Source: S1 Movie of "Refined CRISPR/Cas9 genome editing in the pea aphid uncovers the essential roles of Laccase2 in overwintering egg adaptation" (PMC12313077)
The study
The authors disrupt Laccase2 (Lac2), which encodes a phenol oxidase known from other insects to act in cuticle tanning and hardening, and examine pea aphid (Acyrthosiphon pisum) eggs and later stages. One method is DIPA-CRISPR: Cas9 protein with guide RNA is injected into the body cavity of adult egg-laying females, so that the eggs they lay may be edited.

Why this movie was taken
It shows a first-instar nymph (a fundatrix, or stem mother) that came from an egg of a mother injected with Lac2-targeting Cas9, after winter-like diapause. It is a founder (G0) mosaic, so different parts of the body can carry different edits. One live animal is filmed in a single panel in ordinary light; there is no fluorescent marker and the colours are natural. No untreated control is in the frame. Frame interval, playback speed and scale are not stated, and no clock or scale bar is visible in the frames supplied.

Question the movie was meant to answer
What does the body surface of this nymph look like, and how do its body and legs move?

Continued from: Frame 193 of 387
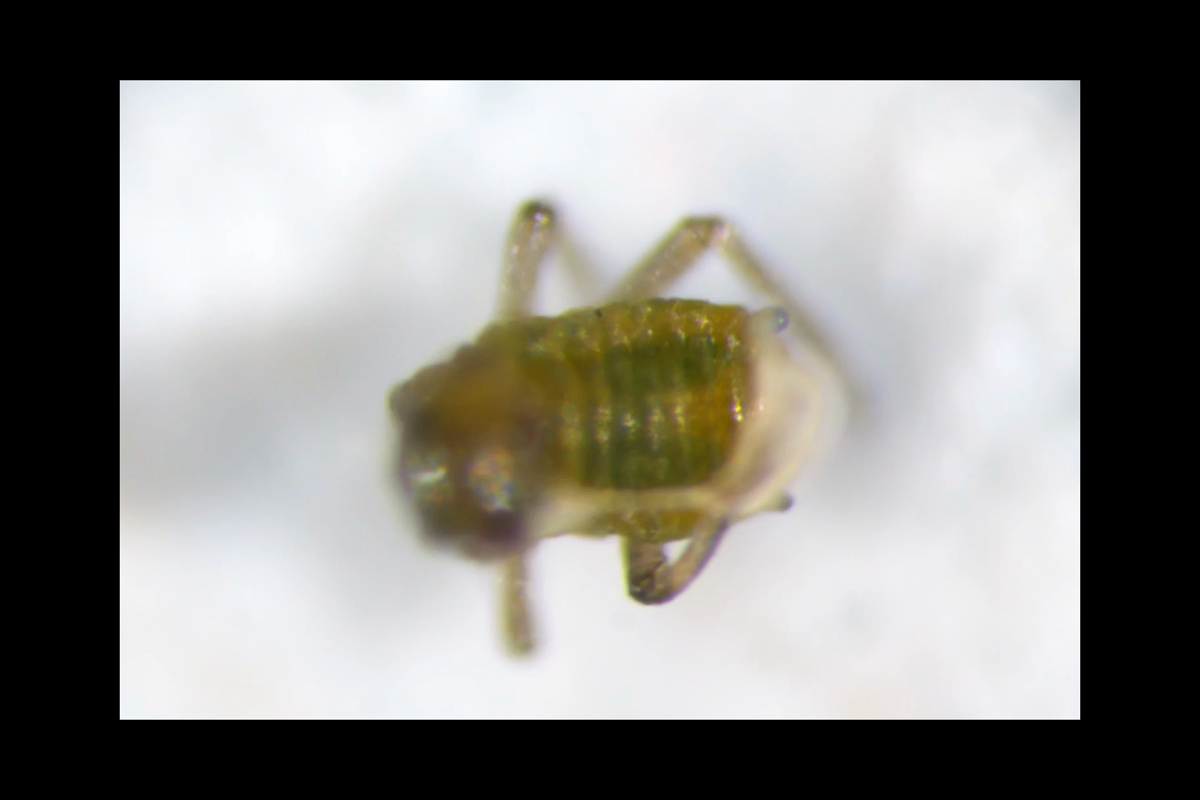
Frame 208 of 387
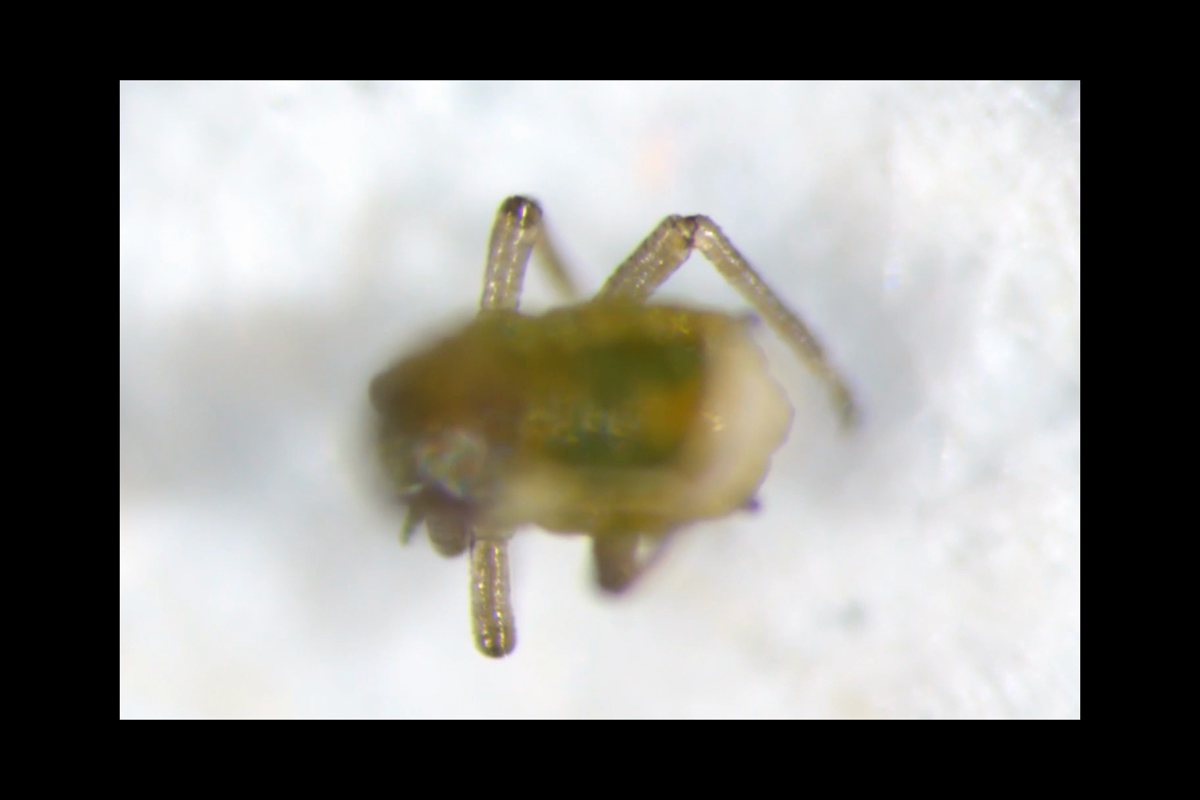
The nymph takes no step, but its body moves headward by about six per cent of its length, mostly early, and then sways slightly. The knees on the opposite flank go about two-thirds as far, while the ground shifts much less, mainly with refocusing. The lower end of the opposite hind leg keeps its place on the ground while head and trunk sway above it, so that leg probably stands on its foot and the body moves over it. Focus moves below the back, so the vanished trunk pleats have not flattened.

The legs are now the informative part. The opposite legs and the near front leg have straight, tubular, lightly brown segments with darker knees, so they are neither unpigmented nor collapsed. Tanned cuticle would hold that shape, but haemolymph pressure could also help. The near hind leg blurs as these sharpen, so its knee sits higher. In the previous frame its lower segment curved back to the pale material, so it may be caught there rather than supporting the body; I see no attachment.

That material's rear edge now looks lobed and lies between the probable cornicles. My earlier reading of it all as an unshed sheet may be too simple: part could be the pale abdominal tip. A narrow projection emerging beside the head may be an antenna.

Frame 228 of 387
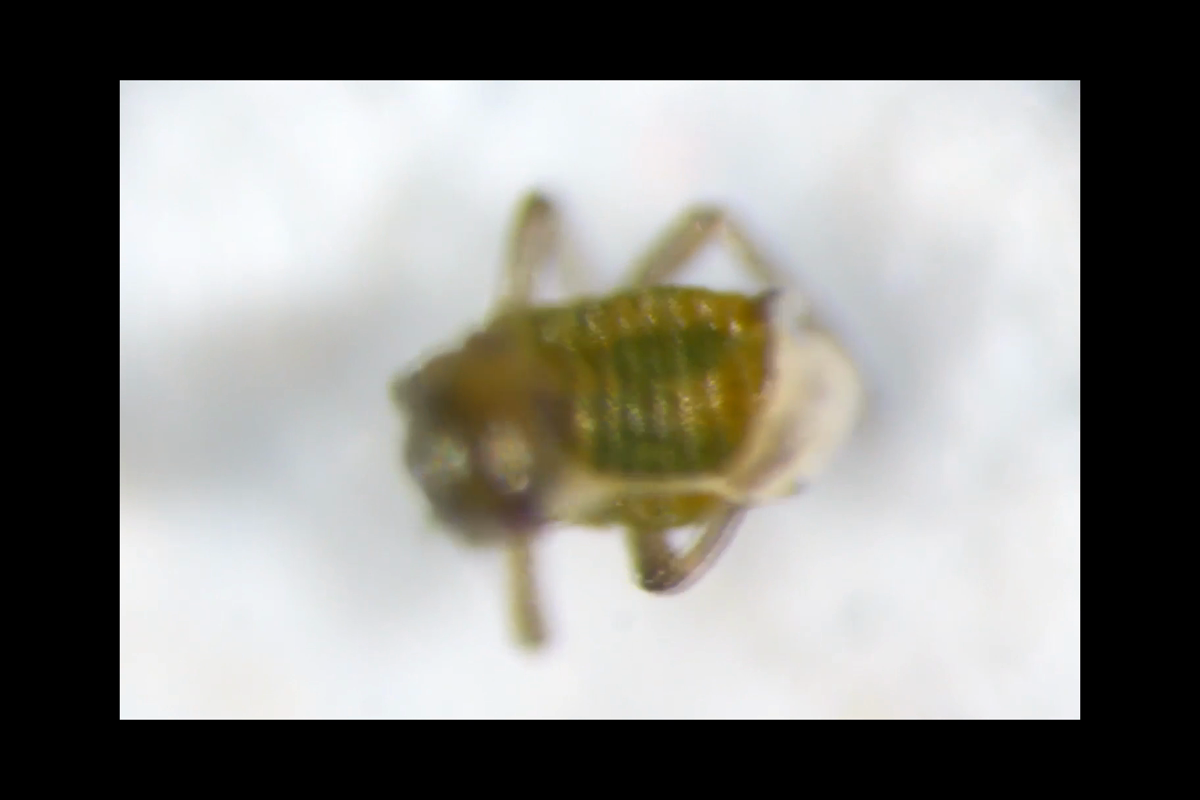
The nymph stands on at least one foot and rocks its body over it. At the lowest focus the opposite hind leg's lower segment ends in a short, darker, bent tip that sharpens along with the surface fibres. This is probably the foot, and it keeps its place among the fibres while head, trunk and knees sway slightly. Late in the interval the trunk slides tailward by about six per cent of the body length relative to the ground, the near-side legs as far as the trunk and the opposite knees less. No limb cycle follows. The foot therefore seems to hold rather than slip, although how much load it bears is unseen.

When focus climbs back, the trunk pleats and their gloss return, so they had not flattened. The near hind leg's lower segment again curves back toward the pale material and ends there out of view, so being caught remains possible. That leg moves with the body and is not seen to push.

That material now shows folds converging at the near rear corner, and a pale strip along the flank with pigmented trunk on both sides. This favours a clinging membrane for at least that part, but a pale, poorly tanned mosaic patch or the abdominal tip could contribute.

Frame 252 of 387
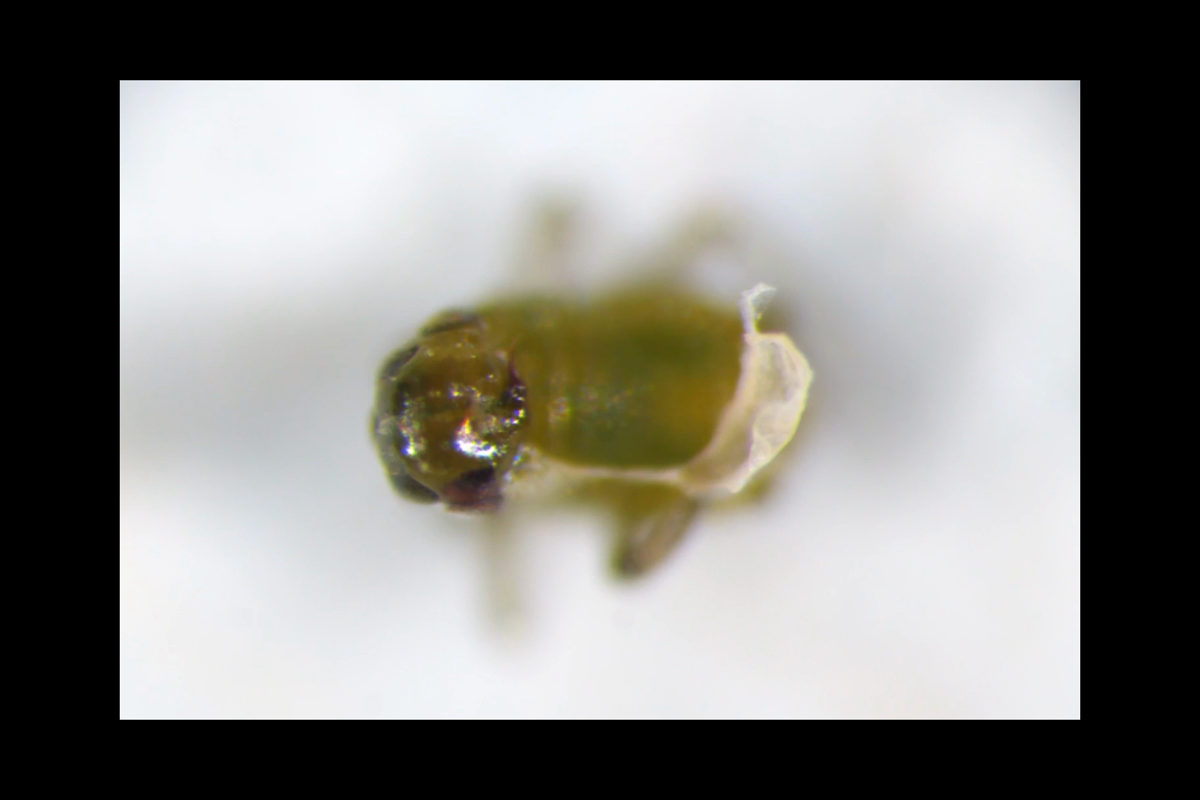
The nymph makes one of its largest rocks without taking a step. Its body first slips a little tailward, to frame 232, then moves headward by about a tenth of its length, the last part in a quick jerk, while its head swings about five degrees away from the flank with the exposed hind leg. Both near-side legs travel headward with the trunk. The opposite front knee instead moves slightly tailward and the opposite hind knee hardly follows. The ground stays still, so this is the body swinging forward over its opposite legs, probably by leg-base muscles, and not a rotating support.

Focus climbs to the head and exposes the clearest surface yet. The head cuticle is brown and glossy, with darker plates around its front rim. Substantial pigmentation therefore exists, probably through tanning, although one view cannot show whether it is normal or how hard the cuticle is.

At the rear, the pale material becomes a thin, crumpled sheet with a free edge and a curled strand at the opposite corner. This strongly favours a clinging membrane over a poorly tanned mosaic patch or abdominal tip, probably embryonic cuticle. The dark spur behind the head appears as a jagged ridge beside similar pale material, which fits an egg burster but does not prove one. No further shedding is visible.

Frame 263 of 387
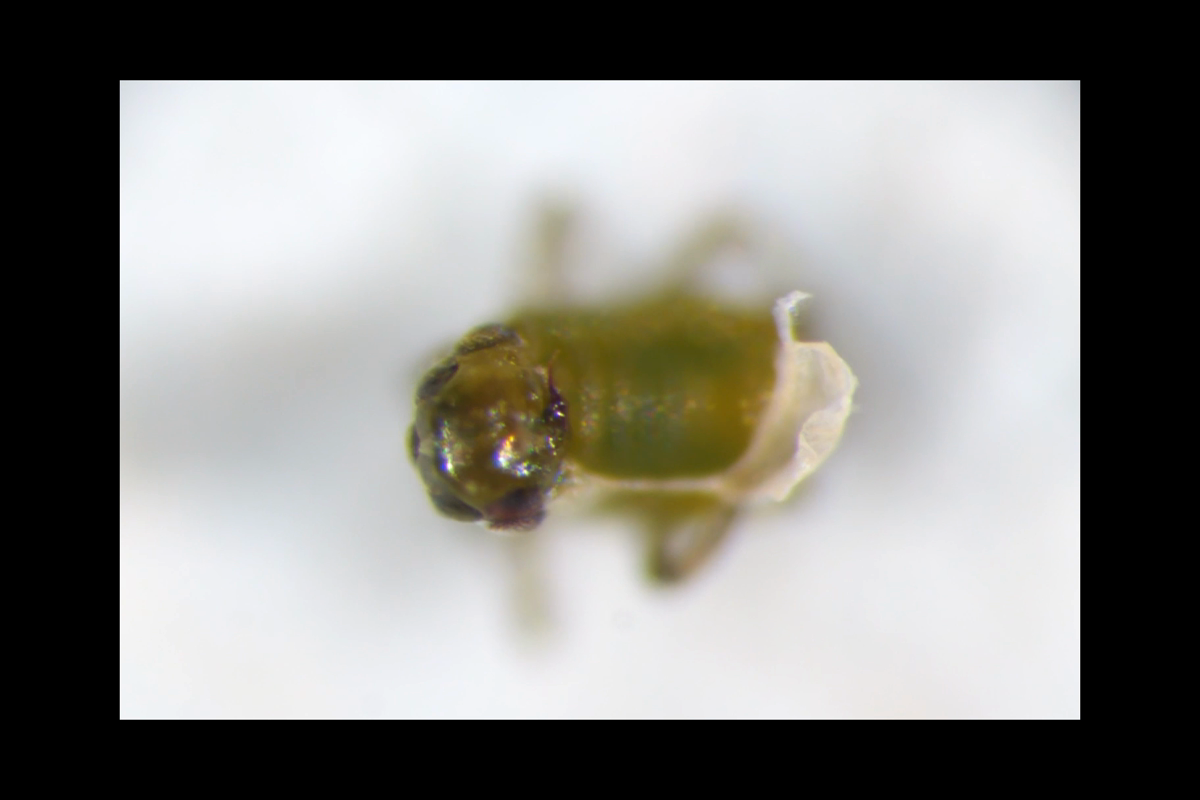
The nymph again rocks back over its legs without stepping. After near stillness for about the first half of the interval, its trunk and head slide steadily tailward and slightly toward the flank with the exposed hind leg. The opposite front leg's knee barely follows, so that leg slants farther headward relative to the trunk, while the near hind leg travels with the abdomen and keeps its bend. These unequal movements repeat the earlier backward sway and make pure camera drift unlikely. Muscles at the leg bases could be shifting the body, but a push or passive tilt would also fit, and neither reading measures cuticle stiffness.

The head glints shift and the dark patches along its rim come into fuller view, consistent with slight tilting or refocusing rather than new tanning. One finely ridged patch lies roughly opposite the compound eye and might be the other eye, so not every dark rim patch need be tanned plate. The membrane rides with the abdomen and does not slip off.

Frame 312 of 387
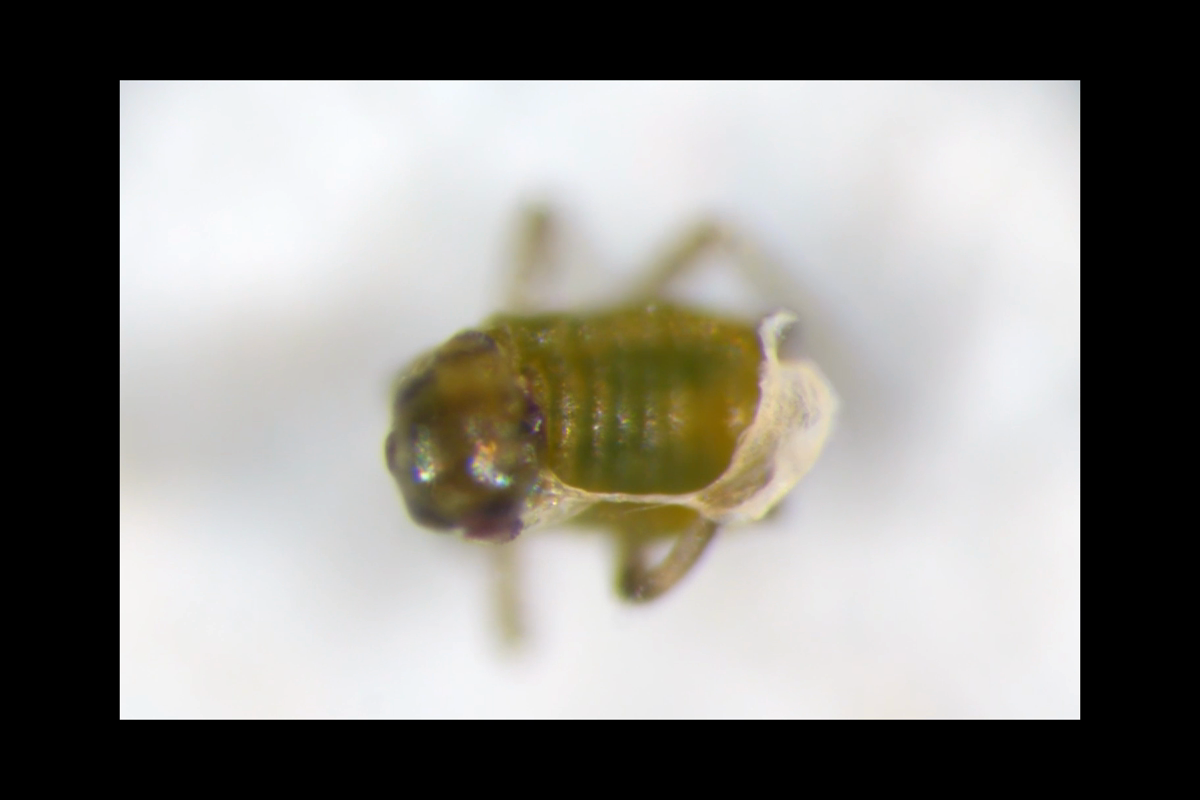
The nymph rocks back and forth twice in this interval, still without a step. Its body slides tailward to frame 275, headward to 282, tailward again to 295 and headward to 303, the later swings covering about six per cent of the body length each, and it ends somewhat headward of where it began. The near hind leg goes with the trunk, while the opposite front knee moves far less, so the trunk again swings over that leg. The ground stays nearly still, which leaves leg-base muscles as the likeliest driver; air movement or a touch is not excluded. Focus returns briefly to the head and then drops to the trunk, so the fading head detail is not loss of pigment.

The trunk back now shows several regular, glossy cross-folds at the spacing expected of body segments. They are probably flexible pleats between segments, and neither their presence nor their shine reveals how well the cuticle is hardened. The green and amber beneath probably belongs largely to internal tissue.

The clinging membrane runs as a nearly straight cord from crumpled material behind the head to the rear cup, with fine strands beside it. The cord may be under tension. The near hind leg's folded-back segment passes close to the cup's corner, so tethering remains possible, but I see no tug between them.

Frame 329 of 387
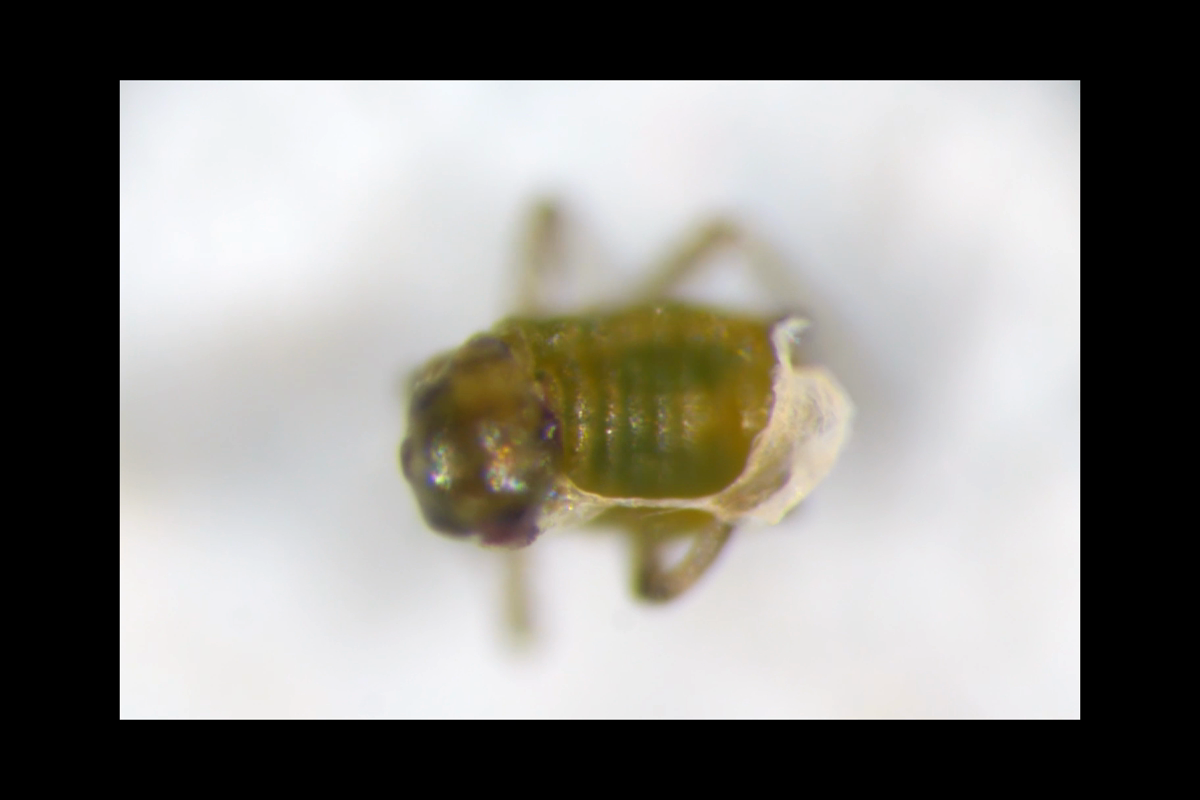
The nymph sways tailward by about three per cent of the body length and takes no step. The head, trunk and near hind leg slide back by frame 320, return part of the way, go back again by 326 and end close to there. While this happens the opposite front knee keeps its place, and only in the last few frames does it move tailward too, after the body has stopped advancing that way. The ground stays still throughout, so the late movement is the leg catching up with the body and not a shift of the support. This is a weaker version of the earlier backward rocking and probably reflects small muscle contractions at the leg bases.

The membrane cord keeps its length and line through the sway, and the rear cup stays on the abdomen. Because both ends of the cord ride on the animal, its straightness need not mean that it is pulling against anything outside. The near hind leg keeps its bend beside the cup, so whether it is tethered remains open.

The head stays brown and glossy and the trunk pleats keep their spacing, with no sign of further tanning, shedding or body contraction.

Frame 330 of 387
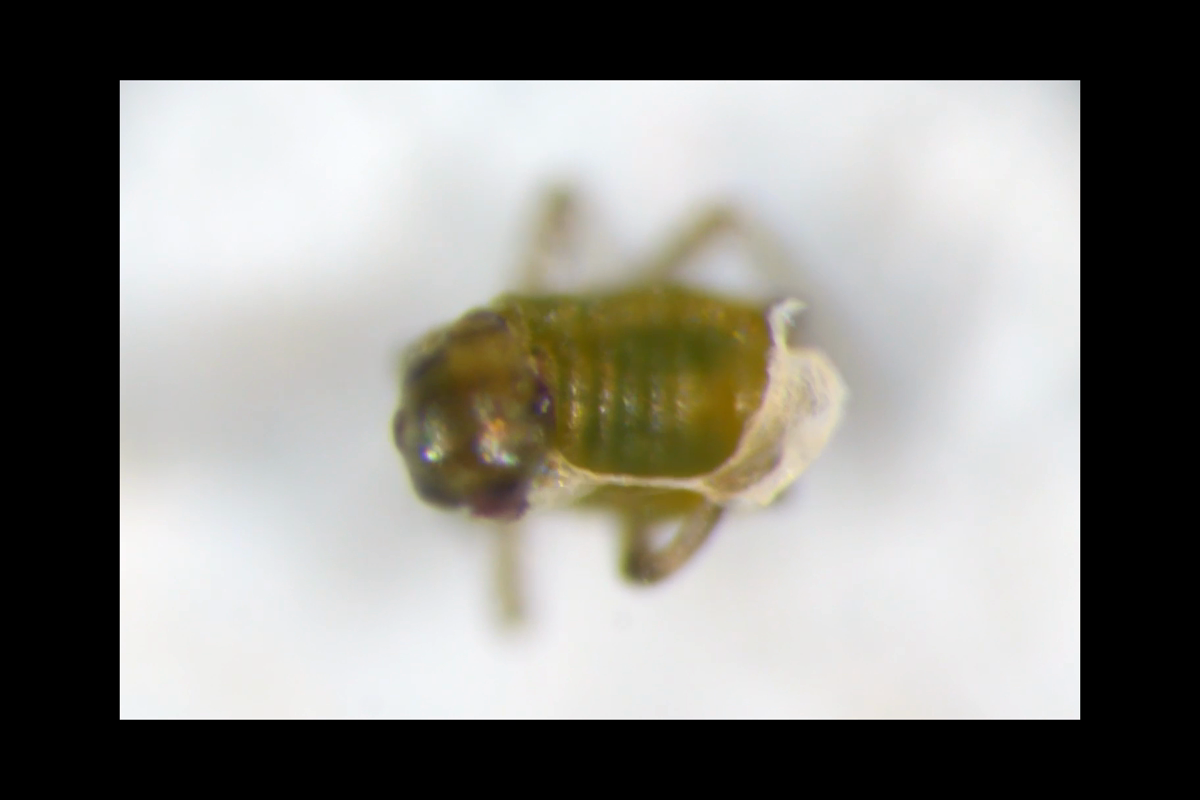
The nymph's body lurches sideways toward the opposite flank in a single frame, by about five per cent of its length, with the head going farther than the rear and turning about two degrees away from the exposed hind leg. The front legs move toward that flank only about half to two-thirds as far as the head. The opposite front knee shifts tailward and the near-side legs headward, as a whole-body turn requires. The trunk has therefore swayed over its lower limbs as well as turned.

The ground hardly shifts, so a moved support is unlikely. Leg-base muscles could produce such a lean, and so could a nudge to the body. A quick jerk toward the same flank occurred at frame 135, so abruptness alone does not require a cut in the recording, although lost frames remain possible and would make the movement look faster than it was.

No leg visibly steps or changes its bend. The near hind leg moves roughly with the abdomen, and the membrane cord and cup stay attached, leaving tethering unresolved.

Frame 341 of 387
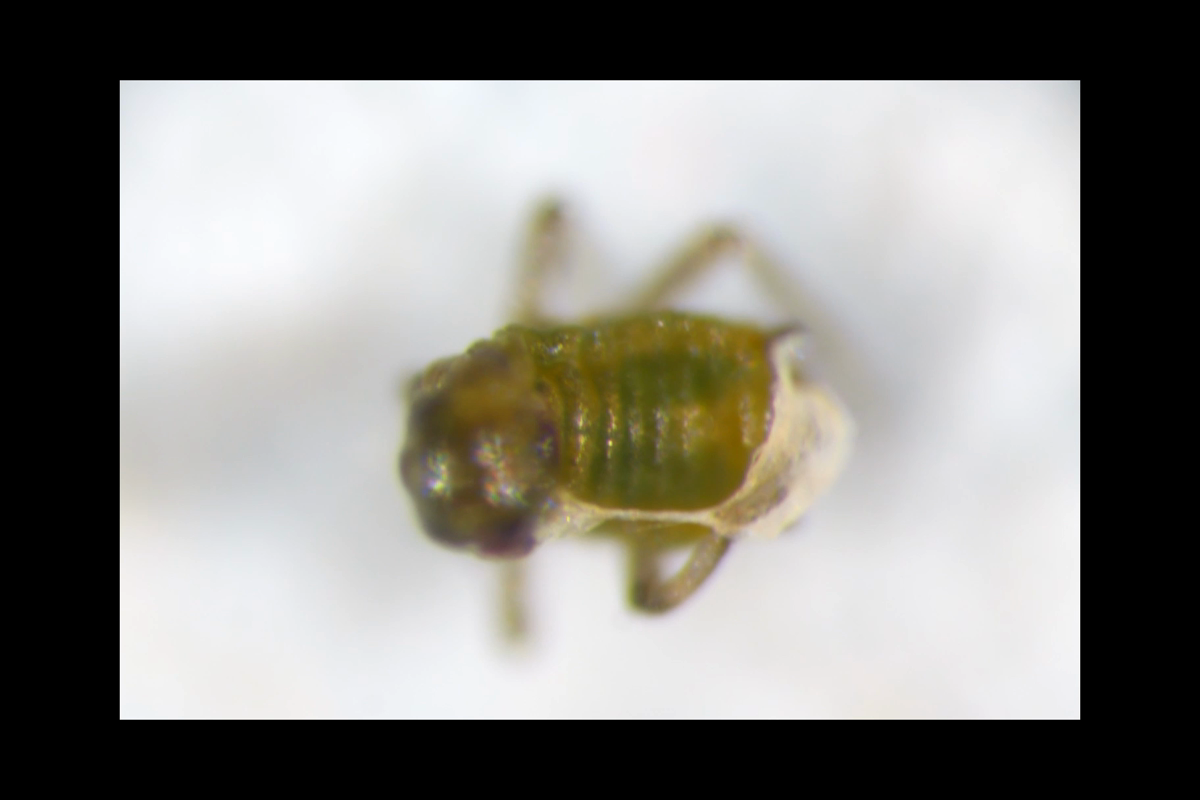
The nymph swings back from its sideways lean without taking a step. Up to frame 337 the body and opposite knees go headward together while the near front knee hardly follows; then head and trunk slide smoothly tailward and toward the flank with the exposed hind leg. Over the whole interval the body moves toward that flank by about seven per cent of its length, head and rear about equally, so it shifts sideways with hardly any turn. During the later swing the opposite front knee hardly moves sideways, so the trunk sways over at least that limb, and the ground stays nearly still.

Muscles at the leg bases are probably recentring the body, with joint movement taking up the difference. A passive sway remains possible, because the high-lying trunk would also move farther than the lower knees. Neither reading measures cuticle stiffness.

The near hind leg travels with the abdomen and keeps its bend, while the membrane cord and cup stay attached. The trunk pleats keep their spacing, and their sharper gloss comes from lower focus, not new tanning.

